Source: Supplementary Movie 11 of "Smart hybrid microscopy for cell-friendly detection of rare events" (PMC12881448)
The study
The authors build a microscope that watches living cells in phase-contrast, which needs no fluorescence excitation, and switches on fluorescence only when a neural network flags an event of interest. Events studied include organelle contacts and mitochondrial divisions.

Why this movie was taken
It is an example run with the network trained to find mitochondrial constrictions that may precede division. A COS-7 cell (monkey kidney line) expresses DRP1-mEmerald; DRP1 is a protein that assembles at mitochondrial constrictions and constricts them further. Left: phase-contrast (gray), with above-threshold network event score overlaid in orange; mitochondria have no fluorescent label. Right: DRP1 fluorescence (magenta), recorded only when triggered; otherwise the panel is black and labelled "DRP1 (inactive)", which does not mean DRP1 is absent. 63x objective, 1 frame per second, printed clock 0 to 54 s. Scale bar 10 µm.

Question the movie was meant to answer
Where and when does the network flag an event, and how do the mitochondrion and the DRP1 signal there behave over time?

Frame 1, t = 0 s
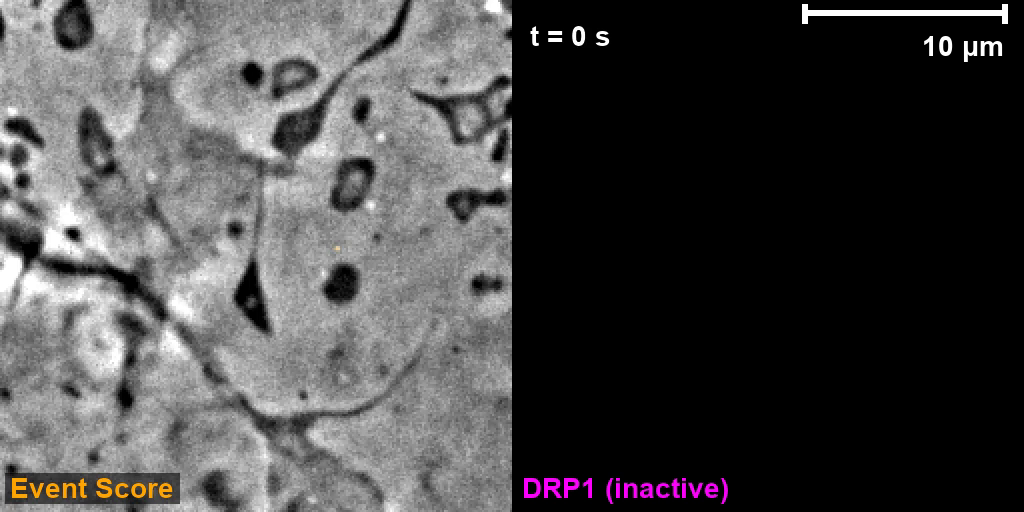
In this thin, spread region of a COS-7 cell, mitochondria are filmed without any label: they are denser than the cytosol, so phase-contrast renders them dark. From other work, a mitochondrion usually divides after ER tubules and actin first narrow it. Cytosolic DRP1, a dynamin-family GTPase, is then recruited by outer-membrane adaptors such as Mff, assembles around the neck and uses GTP hydrolysis to squeeze it further. Not every constriction ends in division; some relax, and a thin tubule can also be drawn out by motor pulling. The experiment asks whether shape alone can reveal a constriction, so that DRP1 is imaged only when it matters.

At the start, the likely mitochondria vary greatly in width. Several are compact, rounded or ring-like, while others have a swollen body tapering into a fine thread, such as the wedge-shaped one near the middle of the region and the larger one above it. Such uneven calibre suggests tension or local swelling, but does not show fission. Some small dark bodies could instead be lysosomes or lipid droplets, and the long curved lines may be cell edges or folds. The network scores almost nothing, just a speck beside a rounded body, so fluorescence is off and DRP1's distribution is unknown.

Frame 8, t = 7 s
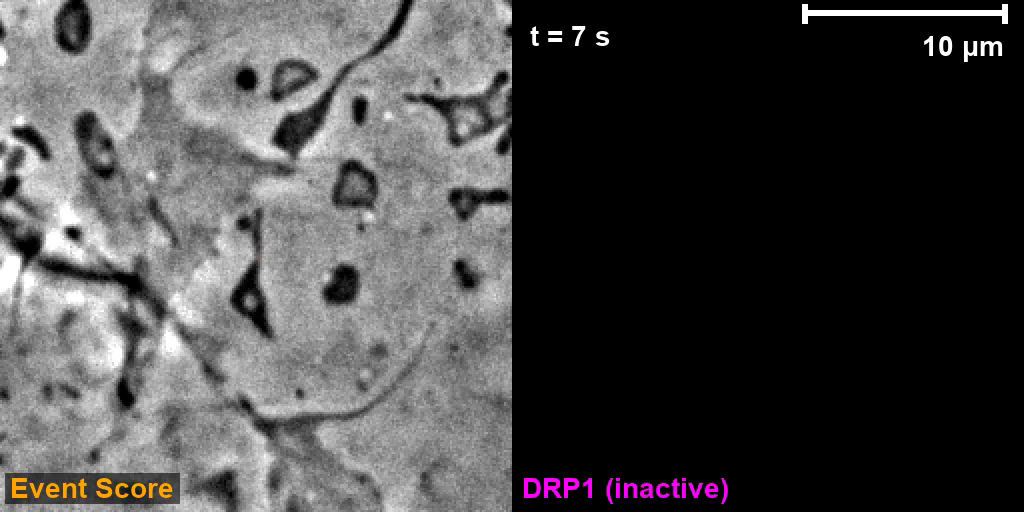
The wedge-shaped mitochondrion is reeling in its thin tubule. At the start the thread ran almost to the fold beside the larger mitochondrion above; by 7 s its tip has withdrawn about 2.5 µm, most of it in the first 4 s. The remaining stalk thickens and darkens, and the pale centre of the body has widened, as expected if membrane and matrix flow back when pulling stops. Where stalk meets body, however, the tubule stays thin, so it is now a narrow neck between two thicker parts. Probably a motor or tether let go and membrane tension drew the tubule in. Recoil after a break just before filming is also possible, but no separation is visible here.

A small dark body drifts up against the stalk from about 5 s; it could be a lysosome, and touching at this resolution does not prove a contact site. Nearby, the ring-like mitochondrion broadens and the compact one becomes indented around a small phase-bright particle, without dividing. The initial score speck has vanished, and a barely visible trace of score appears at the neck at 7 s. Fluorescence stays off, so DRP1's part remains untested.

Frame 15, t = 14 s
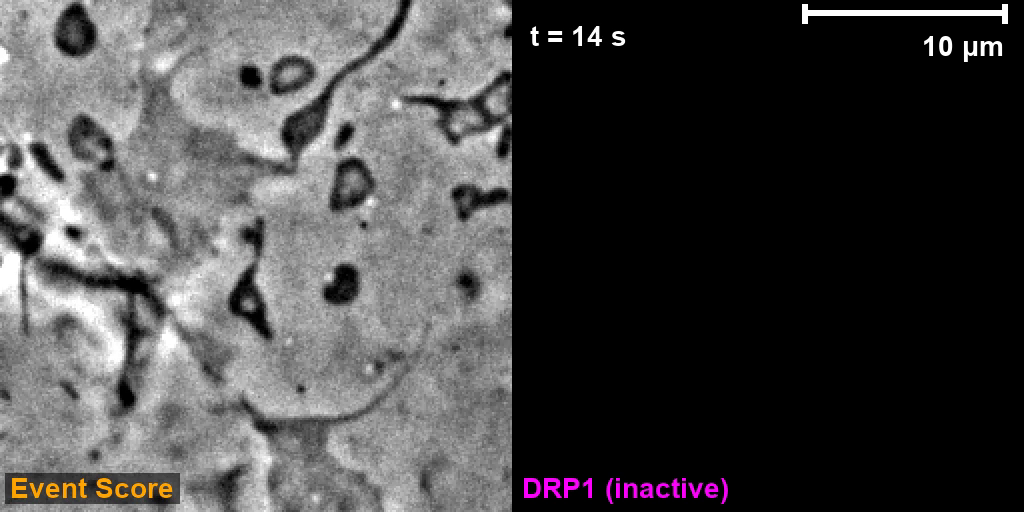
The wedge-shaped mitochondrion is holding a neck where its stalk joins the swollen body, and the network scores that exact spot: a speck at 8 s that grows through 10–11 s, then is gone by 12 s. The score goes but the neck does not. Once the overlay clears, body and stalk are still joined, and the junction, after looking slightly thicker at 12 s, is by 14 s as thin as at 7 s, while the stalk beyond it is clearly thicker. The stalk tip withdraws only about another 0.4 µm, far slower than the first recoil. A spot that stays narrow while returning membrane and matrix fill the tubule on both sides is probably being held, by ER, actin or early DRP1; a locally stiffer stretch of membrane would look the same. Fluorescence never switches on, for a reason the movie does not show, so these cannot be separated.

The small dark body moves off the stalk at 12–13 s and appears to touch it again by 14 s, still without proof of a functional contact. Elsewhere, an elongated mitochondrion becomes shorter and rounder, and the compact one keeps a deep notch with the phase-bright particle seated in it, unscored.

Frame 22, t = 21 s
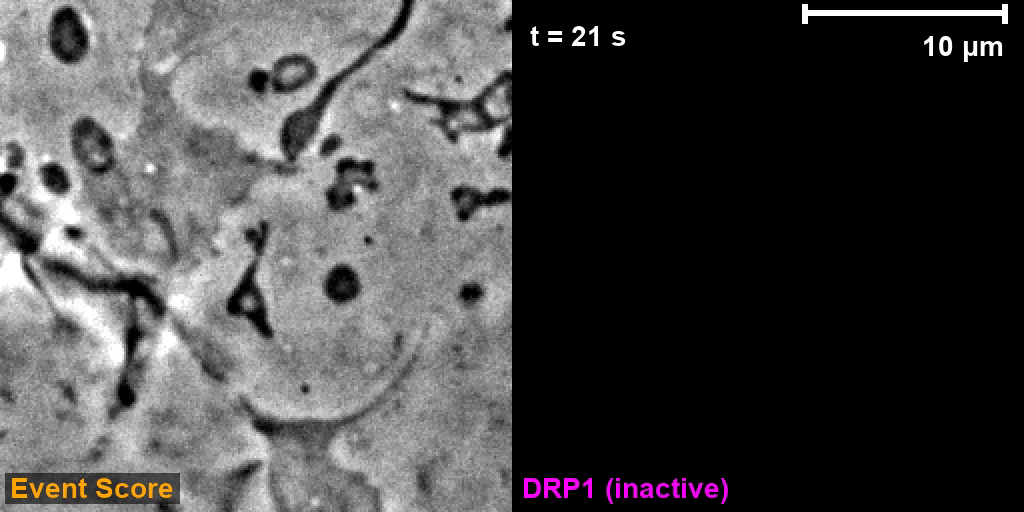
The ring-like mitochondrion beside the larger tapered one abruptly changes shape. It narrows through 18 s, then its smooth outline becomes knobbly and lobed by 19 s and stays so to 21 s, with one flank folding inward where a phase-bright particle, possibly a vesicle, has lain against it. Such a fast transition suggests release of stored membrane tension, collapse of a swollen matrix or a ring opening, perhaps with the particle indenting it, rather than gradual DRP1 constriction. The lobes cannot be resolved as separate pieces, so this is not evidence of division. The network leaves it unscored and fluorescence stays off, so DRP1's part is unknown.

Other mitochondria round up instead. The compact one loses its notch by 19 s, just after the phase-bright particle seated in it moves away at 15–17 s, so the notch was probably an indentation around that particle rather than a step toward fission. The elongated one becomes a short oval at 19–20 s.

The wedge-shaped mitochondrion has largely finished recoiling but keeps its thin neck at the base of the stalk throughout, unscored. The small dark body separates visibly from its stalk at 16 s, then touches it again, arguing for a loose, intermittent encounter rather than a stable tether.

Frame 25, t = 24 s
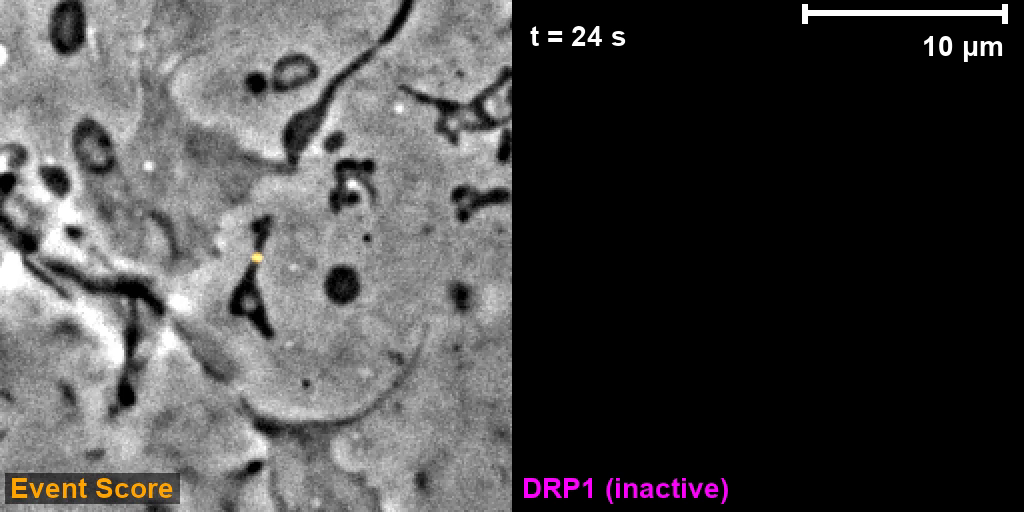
The neck on the wedge-shaped mitochondrion is being flagged again. The network scores it at 23 s and 24 s at the same place it scored at 8–11 s, between the tapering body and the thicker outer end, which is about 2 µm long with the small dark body against its tip. The tubule has stayed thin there in every uncovered frame in between, so this is one lasting constriction rather than a new one. Body and outer end look joined at 22 s; afterwards the score overlay covers the neck, so division cannot be judged. Because the recoil settled long ago, simple backflow explains a neck this persistent poorly. ER, actin or DRP1 may be holding it, but steady pulling or stiff membrane would also keep it thin. Fluorescence is still off, so DRP1's presence there is untested.

The former ring keeps remodelling: by 22 s one lobed arm has become a thin curved thread around the phase-bright particle, and the lower lobe looks hooked by 23–24 s. It is unscored, and more consistent with an opening or unfolding ring than with fission.

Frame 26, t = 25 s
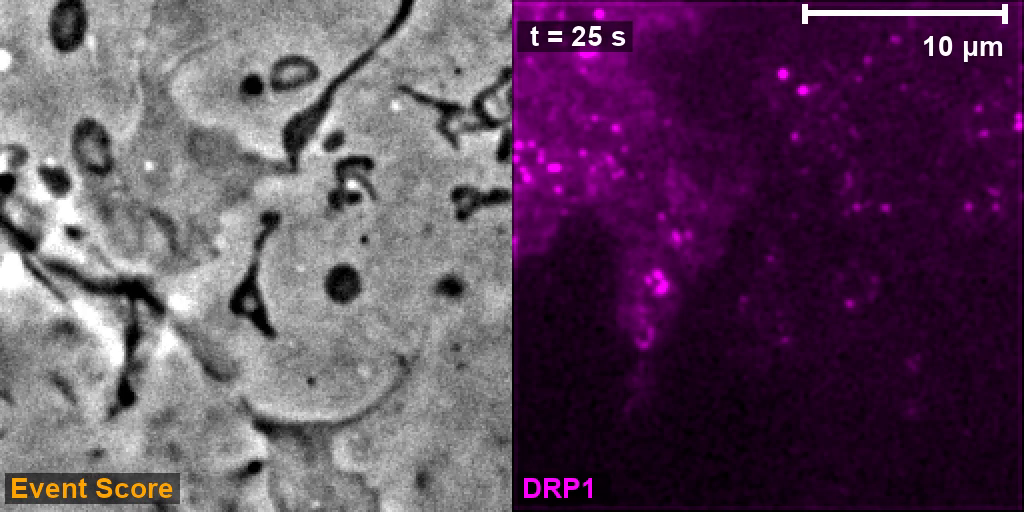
The neck on the wedge-shaped mitochondrion has triggered fluorescence, so DRP1 can be seen for the first time. A distinct DRP1 punctum sits right on the neck scored a second earlier, nearly three times brighter than the cytosolic haze around it, so an assembly is already in place when imaging starts. With no earlier DRP1 image, I cannot tell whether it helped form the neck or arrived after it. The score overlay has gone, and the stalk looks continuous from body to rounded tip, where the small dark body now lies, so there has been no resolvable division.

DRP1 also sits at the side and lower tip of the same mitochondrion, beside the compact one, and next to the lobes and thread of the former ring. In other cells every observed fission had a bright DRP1 punctum, but only about 6% of bright puncta led to fission within 10 min (PMC4755738), so DRP1 alone is not evidence of division. The brightest cluster is at the dark fold, unscored; the stronger haze beyond it probably reflects thicker cytoplasm or a higher-expressing neighbour.

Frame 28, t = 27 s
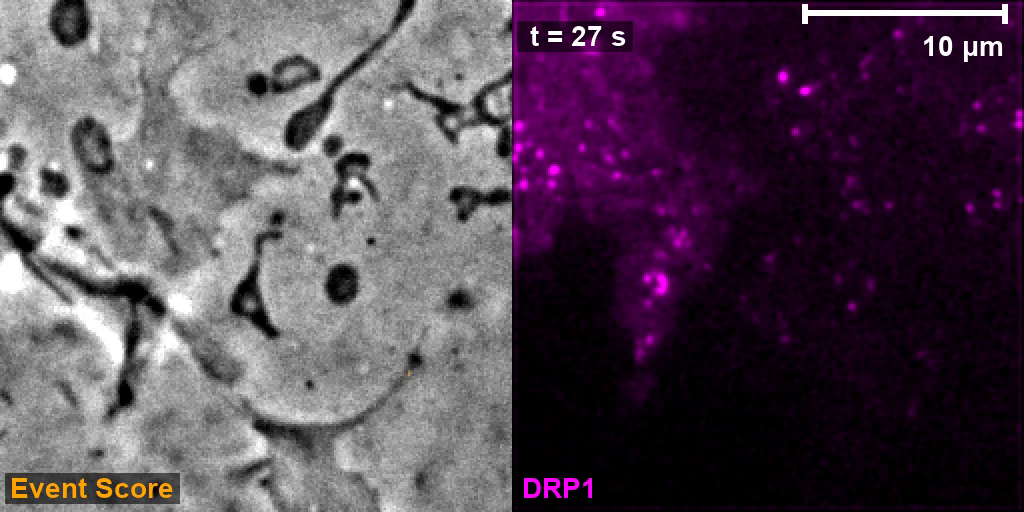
The outer stalk of the wedge-shaped mitochondrion is being remodelled while DRP1 stays on its neck. The end that looked continuous at 25 s bends at 26 s, and by 27 s it forms a sideways hook with the small dark body just beyond it, across a pale gap. A terminal bulb may have pinched off; more simply, the small dark body seen earlier may have moved off the tip, so division remains unproven. The main DRP1 punctum remains exactly at the scored neck, about 2 µm from the gap, and stands out more as the cytosolic haze fades. A second, weaker punctum sits at the end of the hook beside the gap, so DRP1 action there cannot be ruled out either.

The larger tapered mitochondrion also loses its pointed lower tip between 26 and 27 s and becomes rounded about 1 µm back, probably another release of tether or motor tension.

At 26–27 s the network marks only a speck on the thin curved edge beside a dark body. A weak DRP1 punctum rides on that body, which may therefore be a small mitochondrion, but none lies at the scored spot almost 1 µm away; this is possibly a false positive.

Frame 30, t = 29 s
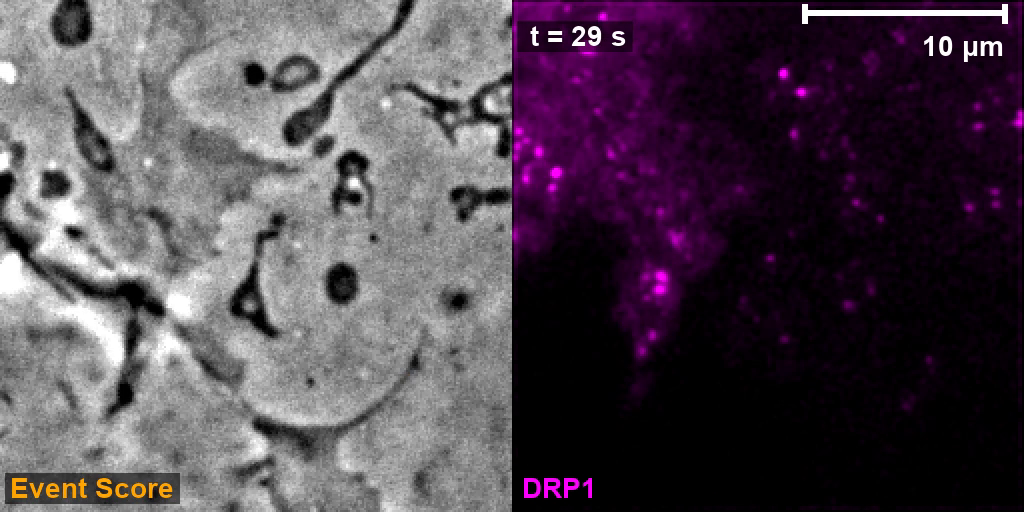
A previously quiet oval mitochondrion in the DRP1-rich, hazier area of the cell is being drawn out into a tubule. Its end away from the wedge-shaped mitochondrion sharpens to a point by 28 s and extends about 1.8 µm in total by 29 s, while its opposite end hardly moves and the body slims. One-ended stretching at about 0.9 µm/s fits a microtubule motor such as kinesin or dynein pulling membrane and matrix forward, the opposite of the earlier recoils. The taper is unscored. DRP1 puncta lie along the flanks of this mitochondrion, but no strong one marks its tip, although the haze could hide a weak one.

On the wedge-shaped mitochondrion, the DRP1 punctum at the scored neck has grown from about half to about the same brightness as the cell's other bright puncta since 25 s, so DRP1 is probably accumulating there, without visible severing. The hook and small dark body lie closer together by 29 s, nearly touching, which weakens the pinch-off reading.

The score at the thin curved edge grows at 28 s and vanishes by 29 s as the dark body flattens into the edge, supporting a false positive.

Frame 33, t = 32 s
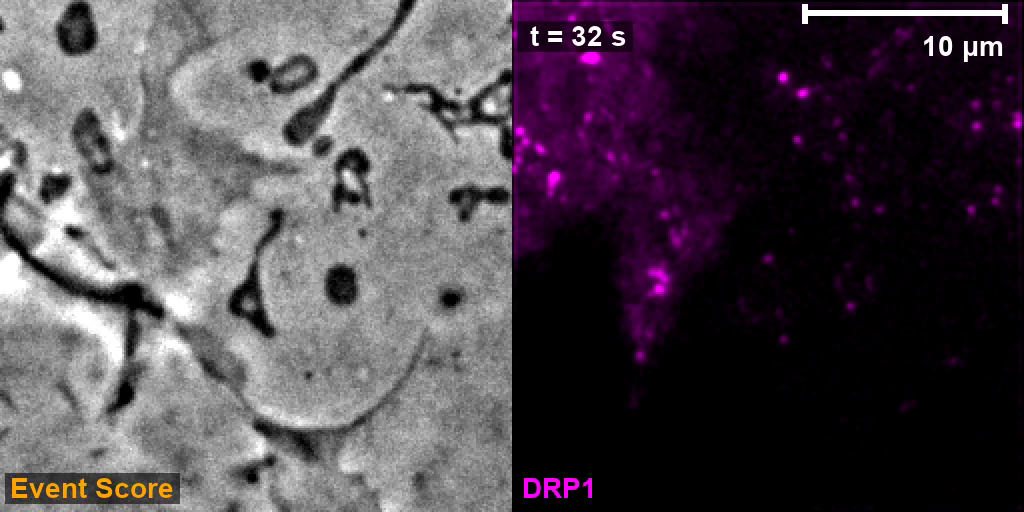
The oval mitochondrion that was being drawn out has let go of its stretch. Its pointed tip withdraws about 1 µm and turns blunt by 31 s, barely two seconds after full extension, and about 1.4 µm by 32 s as the body broadens. Recoil this quick fits a motor detaching while membrane tension pulls the tubule back. No strong DRP1 punctum marks the tip and no fragment is left behind, so scission is unlikely.

On the wedge-shaped mitochondrion, the outer stalk again runs without a resolvable gap into a rounded end by 31–32 s. My earlier pinch-off suggestion therefore now looks unlikely; bending of one tubule, or the small dark body docking on its tip, explains it better. The DRP1 punctum stays on the scored neck, now as bright as the strongest others in the cell, and the neck still joins body and stalk: the assembly is persistent but has not severed it.

A weaker punctum also stays on the outer stalk, near its rounded end. The compact mitochondrion keeps DRP1 puncta at two points on its edge without narrowing, showing again that DRP1 can sit on a mitochondrion that is not dividing. The network scores nothing.

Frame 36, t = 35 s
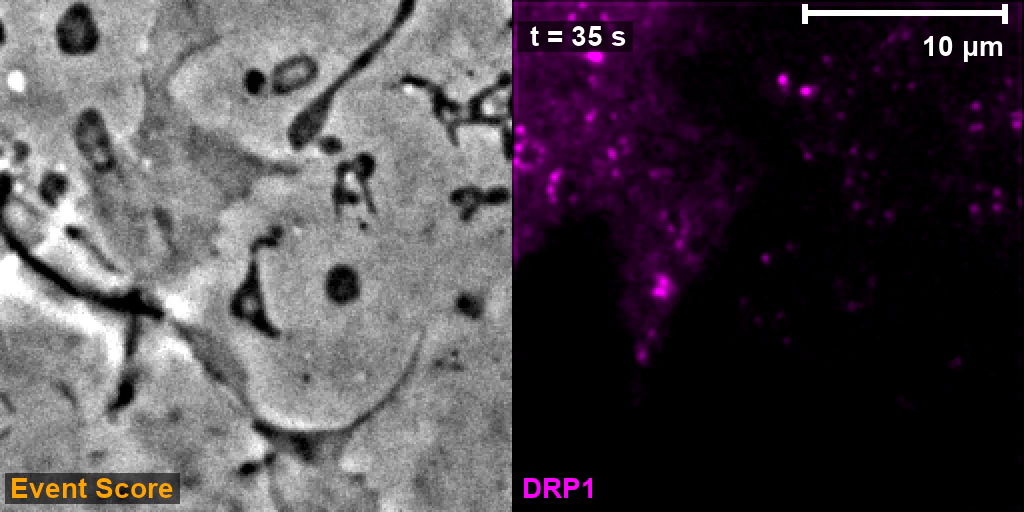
The outer stalk of the wedge-shaped mitochondrion is folding while DRP1 peaks at its neck. The stalk ran into an upright tip at 32 s; by 33 s it kinks sideways just beyond the scored neck and drops almost 1 µm, then stays bent to 35 s. The kinked segment remains joined to the body, which supports a bending tubule over the earlier pinch-off idea. Loss of pull on the tip would let a slack tubule buckle, perhaps with the small dark body pushing or docking there. The DRP1 punctum on the neck is brightest at 33 s, about twice its 25 s level relative to other puncta, and is only slightly weaker at 35 s. A loaded neck that may also hinge freely could be close to separating, though it is not yet visibly thinner.

A branch of the tubular mitochondria beyond the former ring thins to a point at 33–34 s, then recoils over 1 µm into a thicker, blunt end by 35 s, again like motor release. The former ring's rounded head becomes lobed to one side by 35 s, without resolvable separation.

The DRP1 spot beside the compact mitochondrion dims while that organelle stays intact, suggesting disassembly without fission, though focus could contribute. Nothing is scored.

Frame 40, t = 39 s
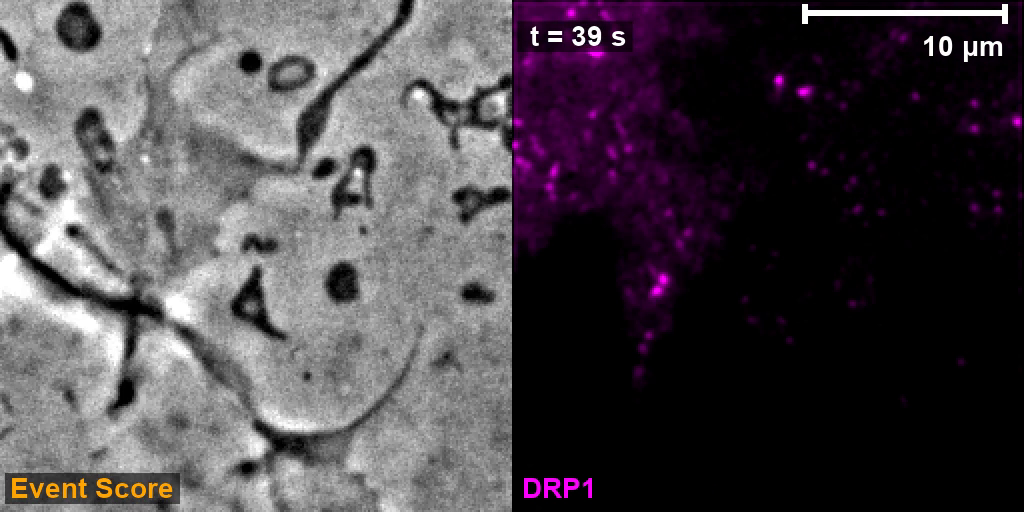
The wedge-shaped mitochondrion now appears to divide. Its stalk still reaches the kinked outer segment at 36 s, but the neck has all but parted by 37 s, and a clear gap persists from 38 to 39 s. The stump on the body recoils about 0.2 µm by 39 s, and the outer segment lies free as a wavy piece about 2 µm across, including what is probably the docked dark body. A connecting thread below resolution cannot be excluded.

DRP1 behaves as expected of a division assembly. The punctum on the neck weakens at 36 s, halves and stretches across the opening at 37 s, and leaves faint spots at the stump tip and at the near end of the outer piece at 38–39 s. Other puncta barely dim meanwhile, so this is a local change. In other cells too, DRP1 splits onto or lingers at the new ends (PMC13364638, PMC4755738). The break falls at the neck scored at 8–11 s and again at 23–24 s, some 13 s after the second warning; the separation itself is unscored.

The opposite tip of the same mitochondrion is drawn out by about 0.5 µm at 36–37 s, so pulling may have helped part the neck. The larger tapered mitochondrion also draws out its lower tip by about 1 µm, touching the fold by 39 s, probably by renewed motor pulling or tethering.

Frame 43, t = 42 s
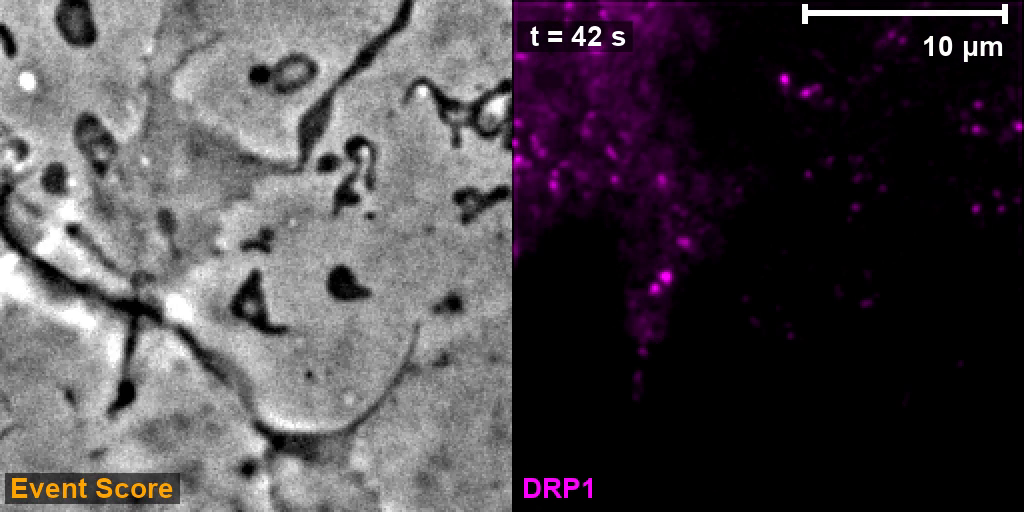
The wedge-shaped mitochondrion stays separated from its outer piece, so the division reading now rests on a gap lasting at least 5 s. Its stump has recoiled almost 0.5 µm in all and become blunter, as a cut tubule would under membrane tension. The DRP1 left at the stump tip fades almost to nothing by 42 s, as expected if the assembly has come apart; a weak punctum remains on the outer piece. The outer piece gains a round knob at its far end by 41 s, either the tube folding up or the small dark body docked on it.

The compact mitochondrion, round at 39 s, grows a blunt beak from 40 s and becomes a teardrop, probably under motor pull. A weak DRP1 punctum lies beside the beak, but there is no neck for it to constrict.

The former ring reshapes abruptly between 41 and 42 s: its head curls, its free thread shortens by almost 1 µm, and the link to its lower lobe looks narrow. It still seems joined, with no clear DRP1 punctum there and no score, so slackening or motor release fits better than fission.

Higher up, a round dark body comes to touch the pale-centred ring-like organelle; a bright DRP1 punctum lies nearby, but proximity alone does not show a functional contact.

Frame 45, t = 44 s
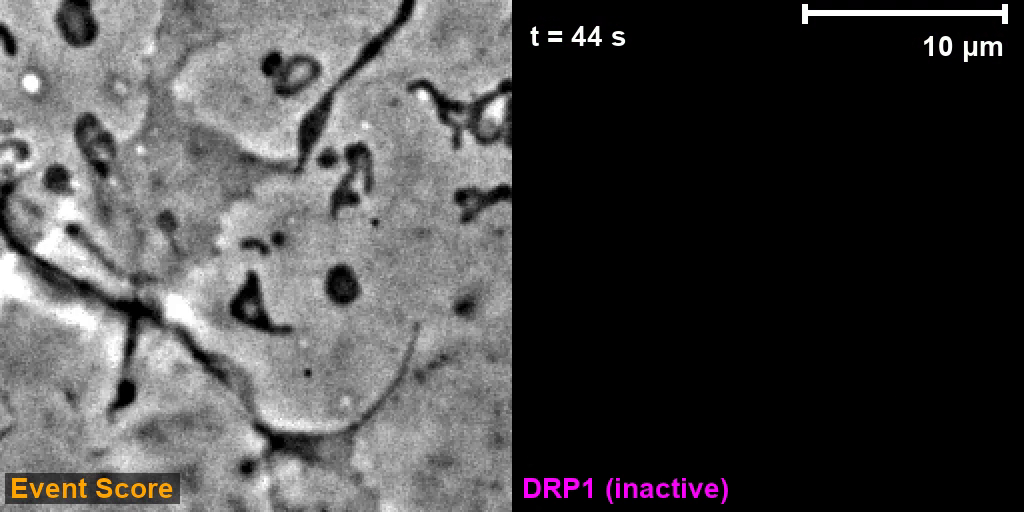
The division of the wedge-shaped mitochondrion still holds: body and outer piece have now been apart for 7 s, and neither shows any sign of rejoining. The outer piece also loses its knob, which still touches it at 43 s but lies free as a round body across a clear gap by 44 s. This favours my earlier alternative that the knob was the docked dark body, possibly a lysosome, rather than the tube folding up. A second scission of the fragment would look similar, but no neck was scored, and the one weak DRP1 punctum on the outer piece at 43 s lay near its middle, not where the knob joined.

The compact mitochondrion reels in its beak by 43 s and is round again, as expected if pulling stops and membrane tension restores the shape. The former ring's narrow link looks thicker by 44 s, arguing further against fission there.

Fluorescence stops at 44 s, after many seconds without a score, so imaging has ended, not DRP1 activity.

